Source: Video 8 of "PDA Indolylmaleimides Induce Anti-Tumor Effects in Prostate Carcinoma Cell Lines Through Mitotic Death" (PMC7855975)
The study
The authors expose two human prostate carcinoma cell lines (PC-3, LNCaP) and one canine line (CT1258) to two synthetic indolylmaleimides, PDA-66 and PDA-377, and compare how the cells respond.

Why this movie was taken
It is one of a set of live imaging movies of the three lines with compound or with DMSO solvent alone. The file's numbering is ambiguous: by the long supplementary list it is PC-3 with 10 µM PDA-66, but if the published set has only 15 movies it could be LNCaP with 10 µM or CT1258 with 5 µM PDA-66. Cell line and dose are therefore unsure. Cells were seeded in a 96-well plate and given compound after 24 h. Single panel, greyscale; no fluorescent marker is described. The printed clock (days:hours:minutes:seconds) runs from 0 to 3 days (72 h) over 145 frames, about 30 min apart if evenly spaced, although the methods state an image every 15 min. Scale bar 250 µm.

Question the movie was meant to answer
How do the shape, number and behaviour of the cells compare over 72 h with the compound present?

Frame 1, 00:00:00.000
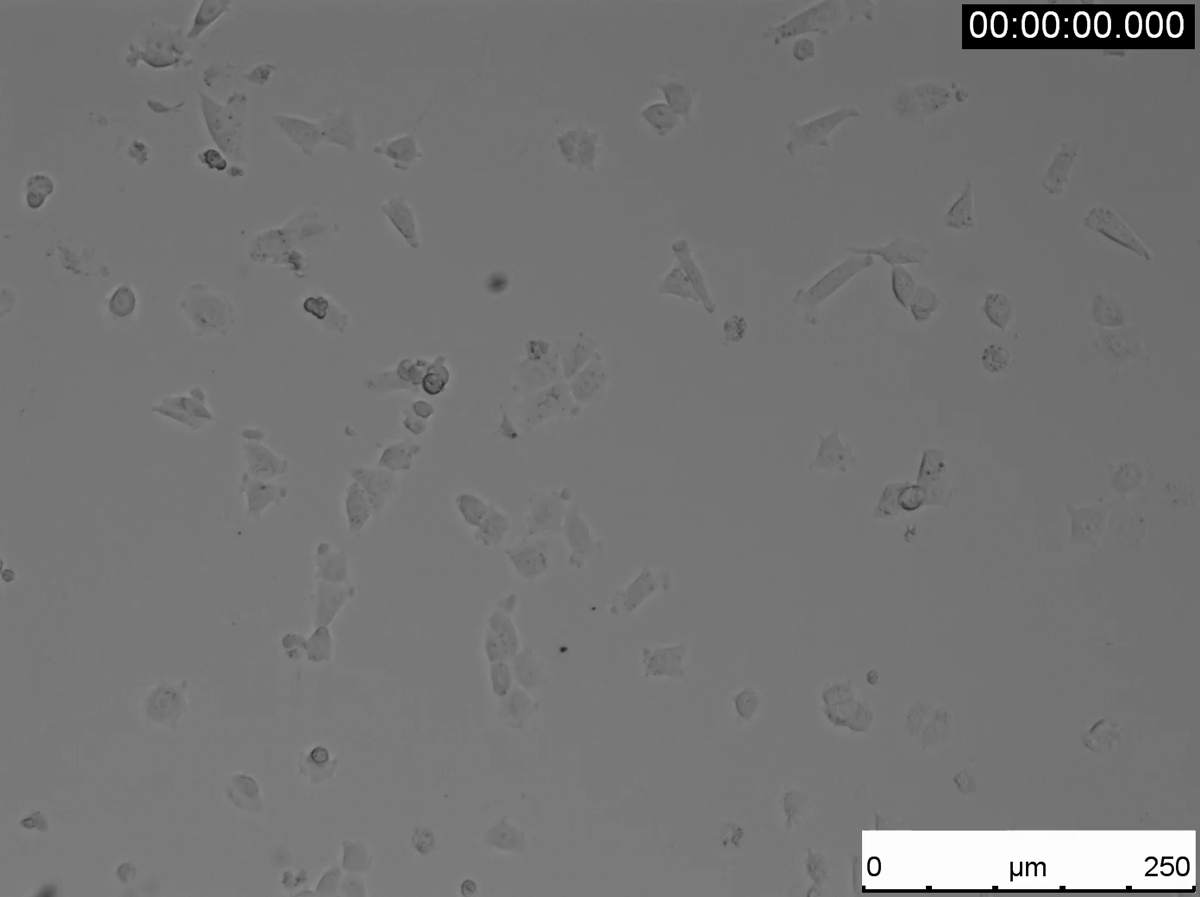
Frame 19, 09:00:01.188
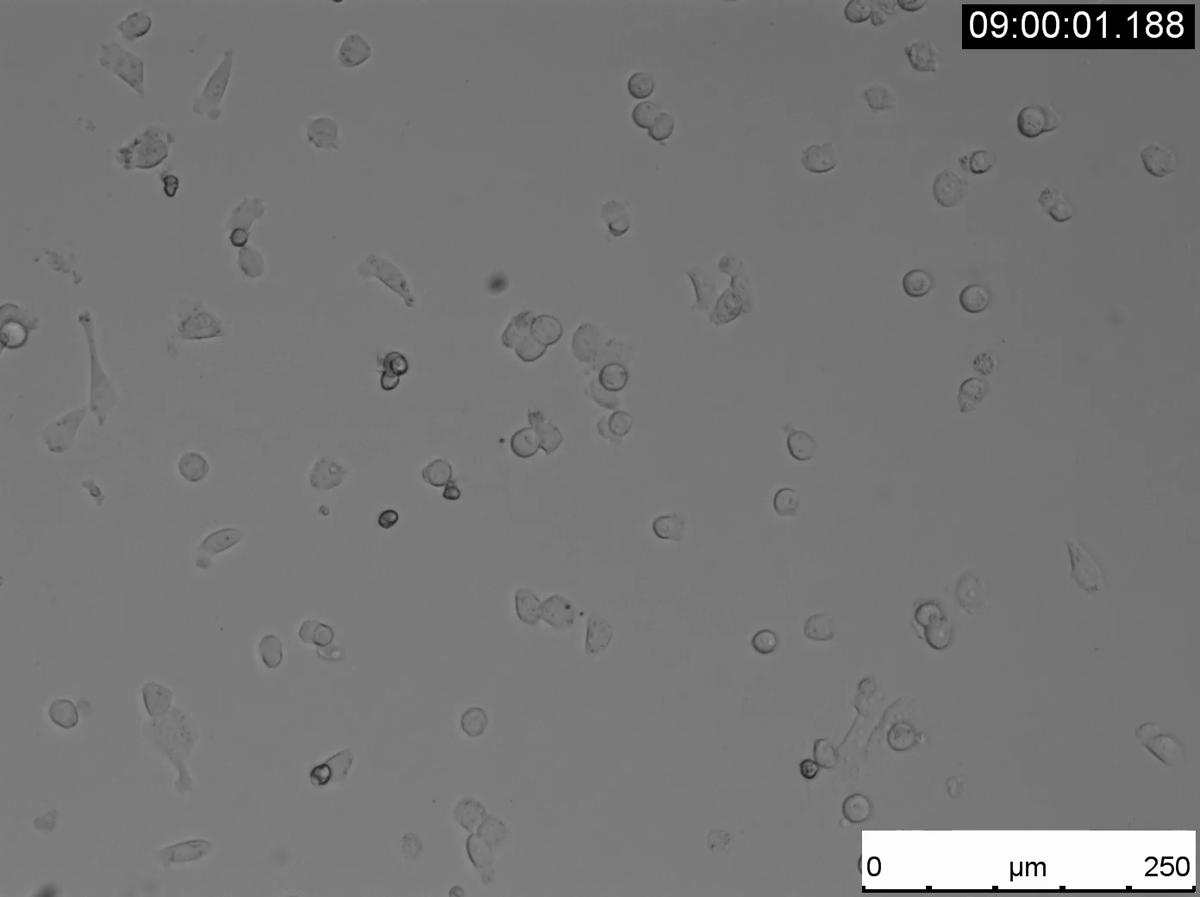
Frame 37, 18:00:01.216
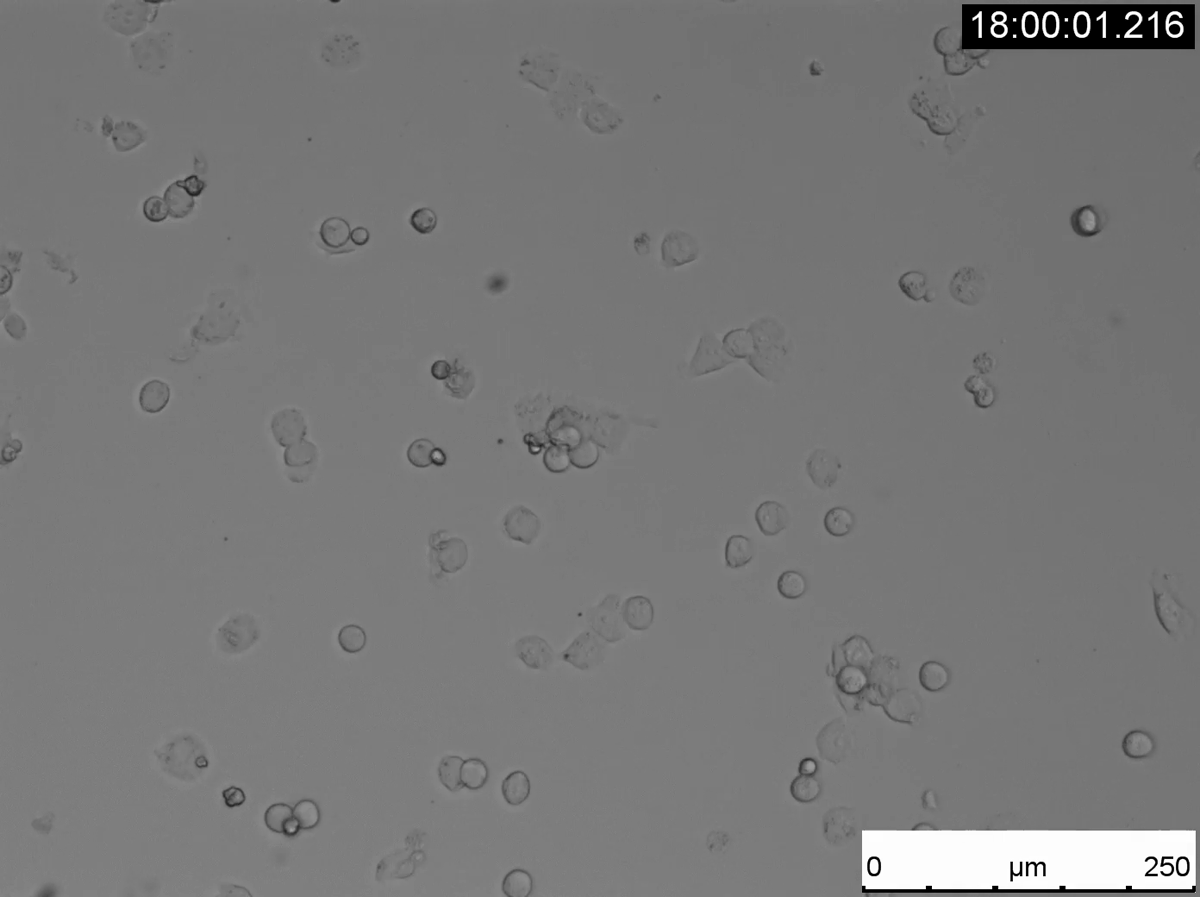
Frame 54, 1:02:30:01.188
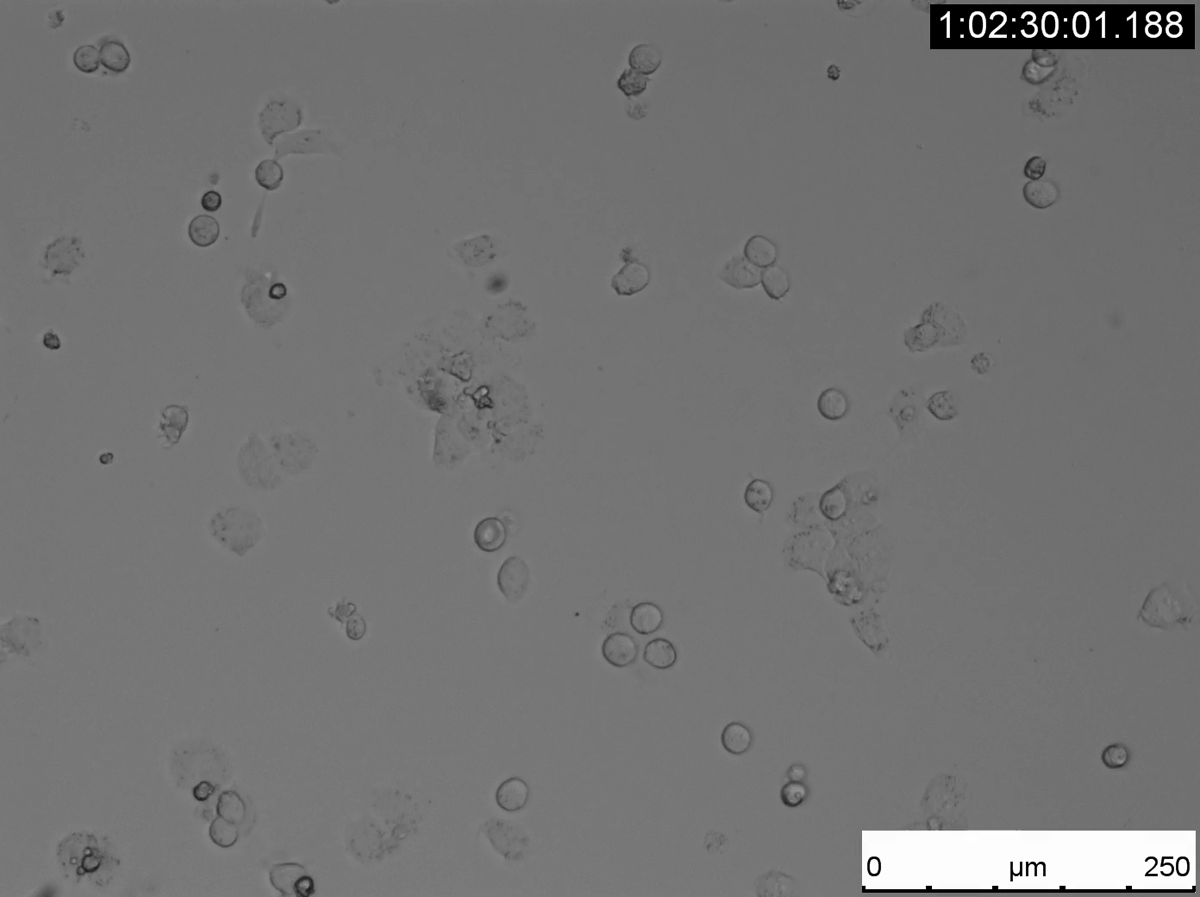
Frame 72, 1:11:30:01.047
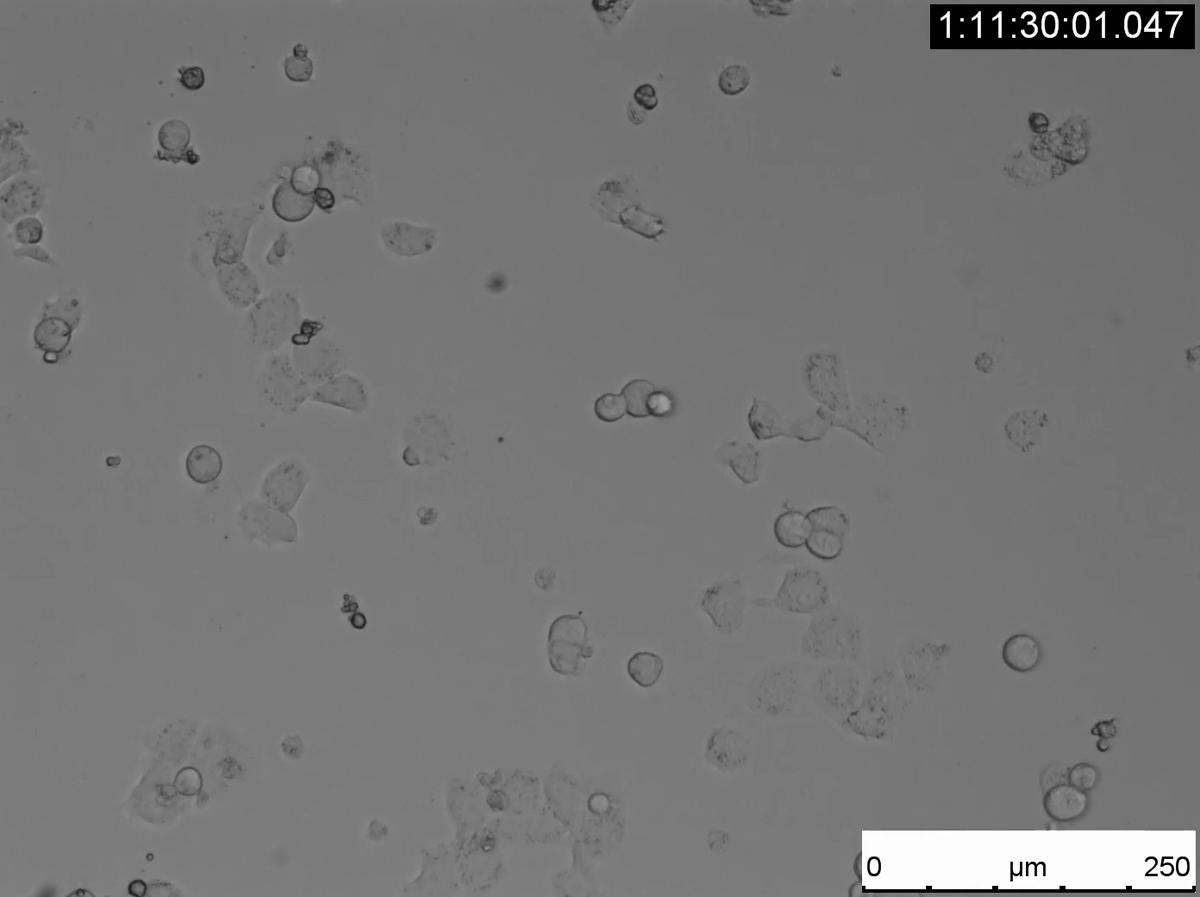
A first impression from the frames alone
Rounding may accumulate faster than mitotic arrest alone allows. Seen: from nearly all spread at 0 h, smooth spheres make up roughly half the cells by 9 h. Established: if every cell entering mitosis is trapped and none escapes, the trapped fraction after time t is about 2^(t/T) minus 1, where T is the doubling time. For T of 24 to 33 h that gives only about 20 to 30 percent at 9 h. Half would need T near 15 h or partial synchrony after plating. Inference: unless this is a very fast line, some early rounding is probably non-mitotic, for example lost adhesion plus raised cortical contraction. That adds a second mechanism to the mitotic arrest reading.

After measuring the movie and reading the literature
Early rounding fits mitotic arrest; "half" is overcounted
Cells do round up within nine hours of adding the compound, but by hand count only about 13 to 18 of some 72 to 75 are lasting smooth spheres, a number that trapping of dividing cells could supply, although no marker of mitosis was available to prove it.

What could not be tested comes first: there is no chromatin marker, entry block or replicate field, so whether any sphere is mitotic is inferred.

Cells do round early in this movie. Compact objects rise from 12 of 72 at 0 h to 39 of 87 at 4 h. The claim that half are smooth spheres at 9 h does not hold under a strict count. In time strips around 59 cells or objects, about 13-18 of some 72-75 live cells are dark-rimmed, nearly immobile and lasting, about 17-25%. Detector tracks of at least 2 h give 6-7 at 8 h, 12-14 at 10 h and 15-16 at 12 h. Against this, unfiltered circle hits reach 30-31 at 10-12 h; they include debris and compact cells. The rest of the apparent half are pale, nucleated, moving cells and debris.

The expected value was also set too low. Video 7, probably the solvent control of the same line (inferred), goes from about 90 to about 220 cells in 24 h by hand, a doubling time near 18.5 h. The formula then allows about 40% trapped at 9 h; even 24 h allows about 30%. The strict count lies below both. Two spheres followed in one crop stayed round at least 13 h and about 6.5-7 h, the second then flattening without division. In Video 7, four of the first 24 strips clearly show a sphere becoming a doublet, and 0-3 spheres at a time last 2 h. This fits the arrest and slippage the paper describes.

Two things stay open. Compact shapes exceed the control at 4-6 h (0.36-0.46 against 0.19-0.31), with only 3-7 lasting spheres at 4 h. But there is no excess at 3.5 h and little at 9 h, and debris is included. Also, attached NIH3T3 interphase cells in nocodazole did not visibly contract. Video 3, PC-3-like and treated, has about 32 of 53 spheres at 9 h by eye, above a rough 35%, but only 16 lasting by detector. Its likely control, Video 1, also has a rise in round cells near 9 h, so synchrony may explain it.

Cell line and dose of Videos 7-9 are inferred; weak BrdU inhibition of CT1258 at 24 h is a mild tension.

Verdict: early rounding is real; 'half are spheres' is an overcount; the need for a second mechanism is not supported in this one movie, though one is not excluded. Rounding and arrest are in the paper, and contractility after microtubule loss is known. Interest is low.

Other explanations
1. Non-mitotic compaction after microtubule loss. FOR: compact fraction at 4-6 h is 0.36-0.46 against 0.19-0.31 in Video 7, while only 3-7 spheres with 2-h tracks are present at 4 h; many compact cells show a nucleus and move. AGAINST: no excess at 3.5 h (0.26 against 0.27) and little at 9 h (0.34 against 0.28); debris and merging; one field; one threshold. About 35% as a contribution to compact shape, about 10-15% as a major source of smooth spheres. Mechanism untested.

2. Partial synchrony after plating, or medium and temperature change. FOR: Video 1 spheres rise to about 14 of 62 near 9 h by eye, detector 5 to 15; Video 7 circle hits also rise early, 3 to 16 by 6 h. AGAINST: not needed for the main count. About 30% as a contribution.

3. Debris or dying cells counted as round: seen; inflates first-sight and detector counts.

4. Focus change or drift: unlikely; single cells round while neighbours stay spread.

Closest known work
Nearest: PMC7855975 (source, opened): same movies; rounding for division, mitotic death and slippage reported. What is left is only the early count.
PMC6888667 (opened by passages): FX-9 on the same lines; rounding, death, slippage; CT1258 called fast proliferating. Other compound; no early count in the passages read.
PMC2705188 (opened by passages): nocodazole raises contractility in non-adhering cells at all stages, but attached interphase NIH3T3 cells did not visibly contract until prometaphase. Known mechanism; argues against interphase rounding of attached cells.
PMC2527616 (opened by passages): CT1258 in mice; no doubling time found.
Search results only: PMC5085236, PMC8459596 and PMC7399486.

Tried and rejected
Raw circle counts as the round fraction: hit nuclei, spread cells and debris. Global compactness as a sphere measure: rises in the control and includes debris. A three-threshold test of compaction returned nothing; only one threshold was run later, so it has no robustness check. Video 6 not scorable. Published CT1258 doubling time not found. Corrected from my first version: sphere lifetimes (one at least 13 h, one 6.5-7 h, not both over 10 h), lasting tracks at 4 h (3-7, not 4-6) and at 10-12 h (12-16), and 'usually' for control divisions (4 clear strips of the first 24).

